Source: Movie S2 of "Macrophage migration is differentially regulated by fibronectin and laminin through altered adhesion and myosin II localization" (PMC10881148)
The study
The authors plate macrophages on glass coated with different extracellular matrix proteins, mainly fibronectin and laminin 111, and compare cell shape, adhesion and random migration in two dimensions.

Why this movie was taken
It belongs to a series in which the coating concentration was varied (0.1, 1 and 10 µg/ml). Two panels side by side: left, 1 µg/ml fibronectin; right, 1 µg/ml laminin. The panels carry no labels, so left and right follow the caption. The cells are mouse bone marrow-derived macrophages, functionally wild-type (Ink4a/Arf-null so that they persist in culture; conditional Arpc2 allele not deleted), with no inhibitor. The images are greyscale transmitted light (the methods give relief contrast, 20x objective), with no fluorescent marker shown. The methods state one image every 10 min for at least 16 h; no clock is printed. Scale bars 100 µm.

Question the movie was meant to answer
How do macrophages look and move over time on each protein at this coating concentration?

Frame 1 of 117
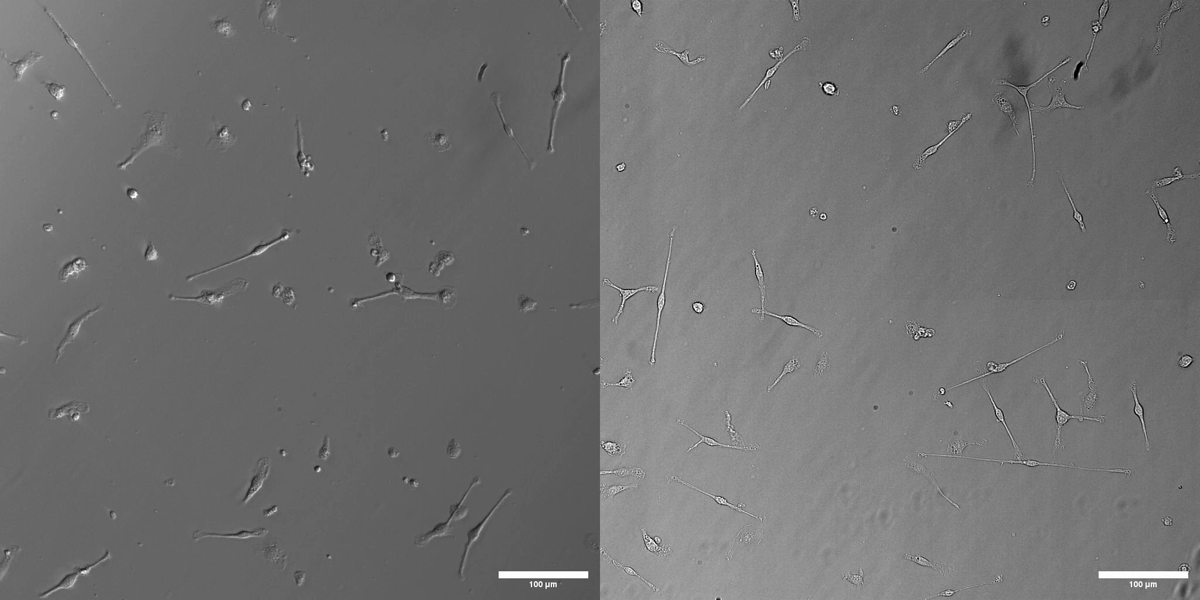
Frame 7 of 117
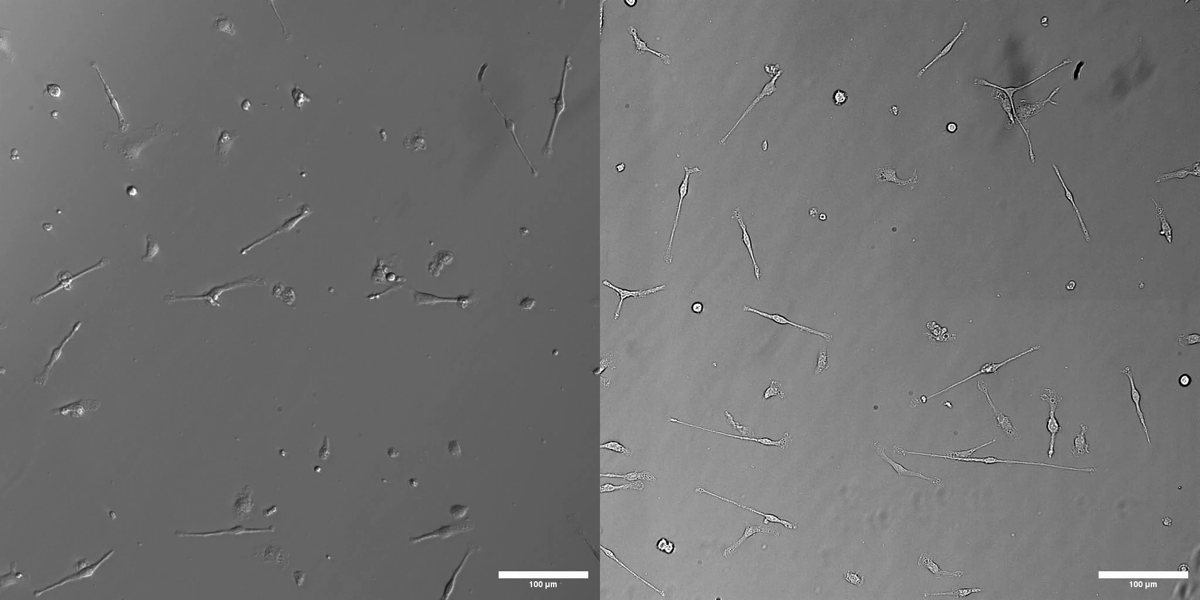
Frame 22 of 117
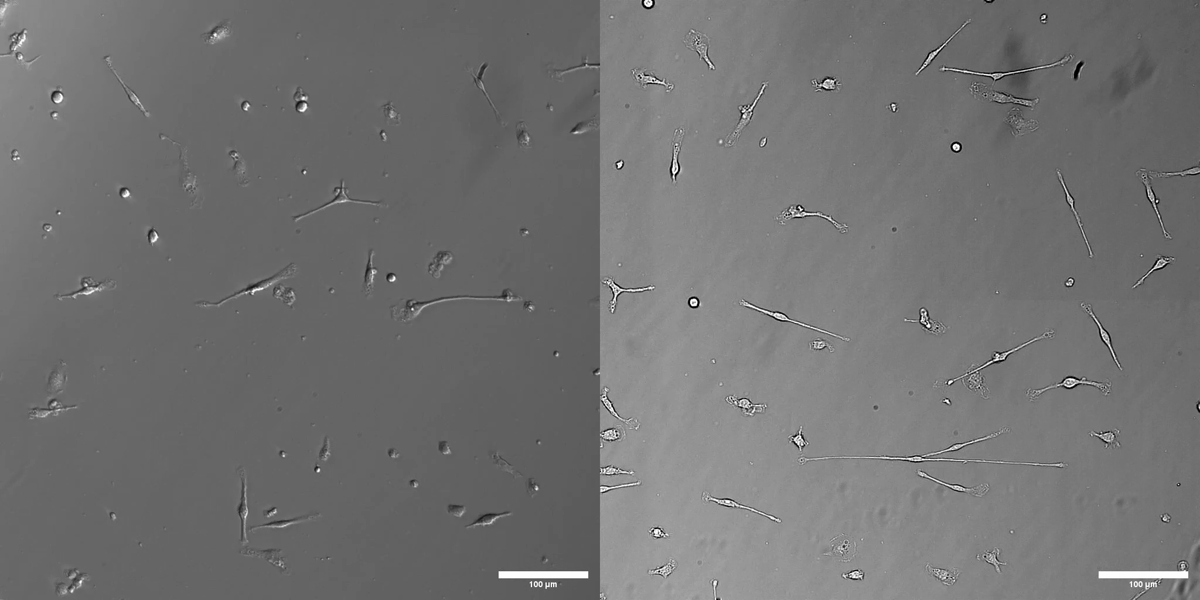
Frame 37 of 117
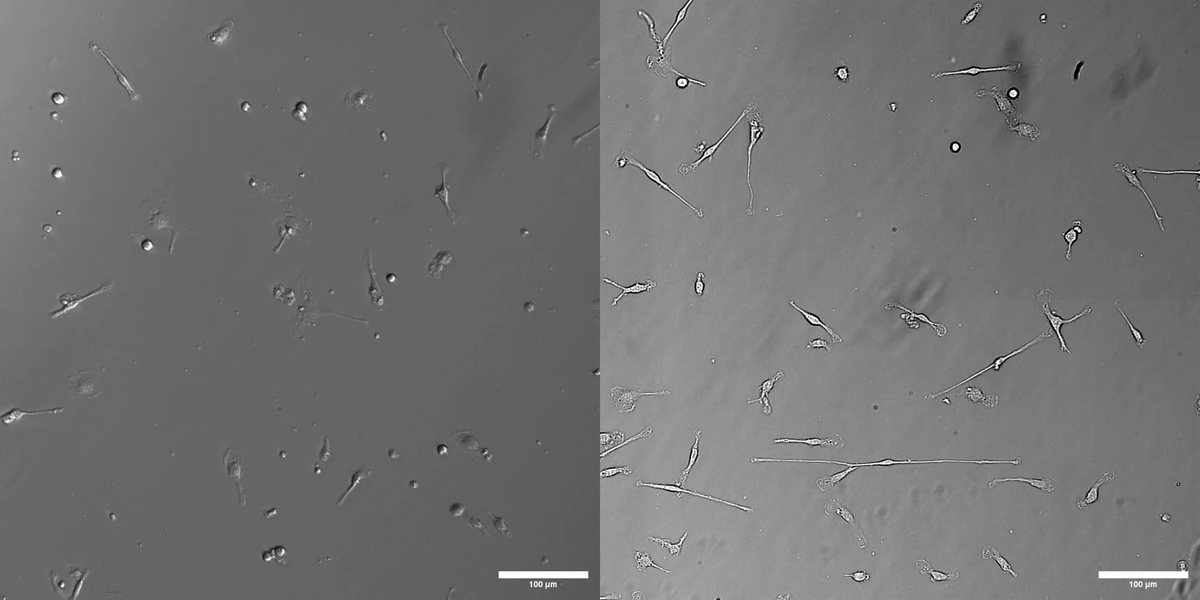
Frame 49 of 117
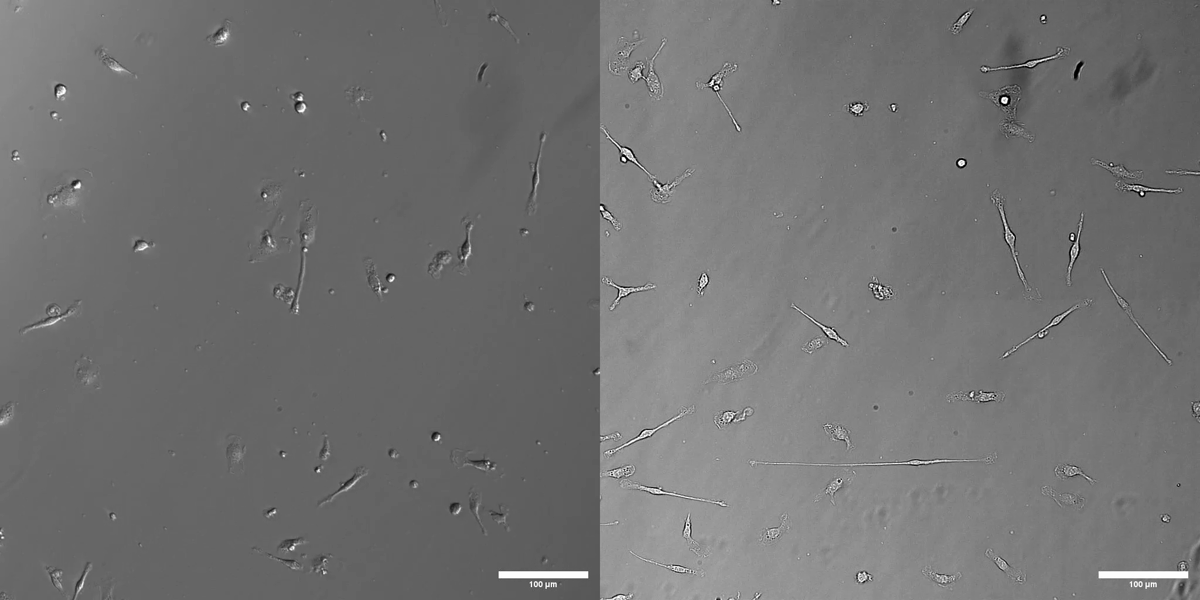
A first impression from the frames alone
Fibronectin macrophages lose their long spindle form over hours, so the matrix difference in shape grows with time. Seen: by rough hand count, cells longer than 80 µm were about as common on fibronectin as on laminin at the start (9 and 11). At the end they were rare on fibronectin (1) but still present on laminin (6). Short spindles, compact cells and flat discs replace them on fibronectin. The shape phenotype at this coating therefore depends on when it is scored. Inference: division into short daughters contributes. Adaptation, secreted fibronectin, or depletion or remodelling of the coating could also contribute.

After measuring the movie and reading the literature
Fibronectin macrophages shorten over hours in one field
In one 18-hour movie field, the number of very long macrophages on a thin fibronectin coating falls from about a dozen to a handful; of the seven whose fate could be assigned, three divided, two left the view and two pulled in without dividing.

First, what is missing: there is one field at this coating, no replicate, no measurement of the coating, and my planned significance test gave no output. What follows describes one field.

The first reader saw long spindle-shaped macrophages disappear from the fibronectin panel while some remained on laminin. The fibronectin part is in the pixels. Segmented objects longer than 80 µm fall from about 10 in the first sixth of the movie to about 4 in the last, and the eight longest shrink from 124 to 92 µm, at constant object number. Hand counts agree: 11-12 at the start, 1-5 late, most of the loss within 6-9 h. Fibronectin focus is steady and the field does not drift. Yet the median length is flat (46.6 to 48.7 µm): the long tail shrinks, not the whole population. The last frame also exaggerates the fall. Laminin is flat by segmentation but goes from 14 to 7 by hand between first and last frames, with 12 in between, and its focus improves, so a growing difference between proteins is less secure than the fibronectin fall itself.

Seven of about twelve long fibronectin cells could be assigned a fate. Three round up and split into short daughters. Two leave the view. Two shorten with no division seen: one stretches and contracts repeatedly for five hours before settling into a broad short form, and one goes from long to flat in about 1.5 h. The reader's inference that division contributes is right; it is not the whole story.

Is it a property of fibronectin? Not shown. At 10 µg/ml, fibronectin cells keep their length apart from a slight late dip, while laminin cells lose theirs early. Mouse cells are imaged after at least an hour of equilibration following seeding, so settling is a natural, untested contributor. Depletion of a sparse coating is possible (labelled signal is several-fold lower at 1 µg/ml) but nothing here measures it.

The source paper uses this movie for speed and persistence, and I found no plot of shape against time in the parts read or in Figs 2, 3 and Supplementary Fig. 2. Four searches found no equivalent time course, from abstracts only.

Verdict: a real fall in long cells in 1 field, best read as division, exit and retraction among about a dozen cells. That shape depends on scoring time holds for this field; a fibronectin-specific adaptation is not demonstrated. Replicate fields with full lineages would settle it.

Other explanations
1. Division alone: 3 of 7 assigned cells. Against: 2 undivided shortenings. Laminin divisions were noticed but not counted, so no rate comparison is made. About 0.15.
2. One-field sampling plus oscillating length: for, late counts swing 1-5 by hand, the median length is flat, and the Movie S1 panels disagree with a fibronectin rule. Against, a consistent early fall by two methods. Probability that replicates would show no such trend: about 0.45 (overlaps with the best explanation).
3. Coating depletion, internalisation or remodelling: labelled fibronectin at 1 µg/ml is several-fold below 10 µg/ml (Supplementary Fig. 2H), so depletion is possible. No test over time; reversible re-extension speaks mildly against. About 0.1.
4. Phototoxicity or poor culture: debris and rounded bodies are present; cells nevertheless keep moving and dividing. Untested. About 0.1.
5. Focus or drift: excluded for fibronectin, not excluded for the flat laminin comparison.
6. Swapped unlabelled panels: cannot be tested. About 0.05.

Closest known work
Nearest paper opened: PMC10881148 (the source). Same: cells, coating and movie; it reports elongated, stable cells at 10 µg/ml fibronectin and faster, less persistent ones at lower concentration. Different: no time trend in shape. What is left as new is only the decline of the long-cell count within one 1 µg/ml fibronectin field. Seen as search abstracts only, not opened: PMC12264731 / PMC12247838 (macrophage migration on matrix on entering confinement; other question), PMC4509762 (macrophage shape transition to elongated form and HDAC activity; other cause and direction), PMC11302856 (elongated amoebae become fan-shaped on fibronectin; other organism), PMC4872764 (cells on 2D substrates typically round up to divide; the ordinary part here). Four searches returned no time course of macrophage length on fibronectin; that is a limited search.

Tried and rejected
A first segmentation merged neighbours and was replaced. Automated laminin counts remain inflated by merges, so hand counts were added; these disagree partly (automated flat, hand 14 to 7 between endpoints). An AR(1) test, threshold sweep, half-field split and Movie S5 measurement gave no output; nothing is claimed from them. Focus and drift rejected as causes on fibronectin. Division as sole cause made unlikely by 2 undivided cells. A central cell that seemed to re-extend at frames 42-46 is not counted, because its identity through the crowded frames 33-42 is inferred.

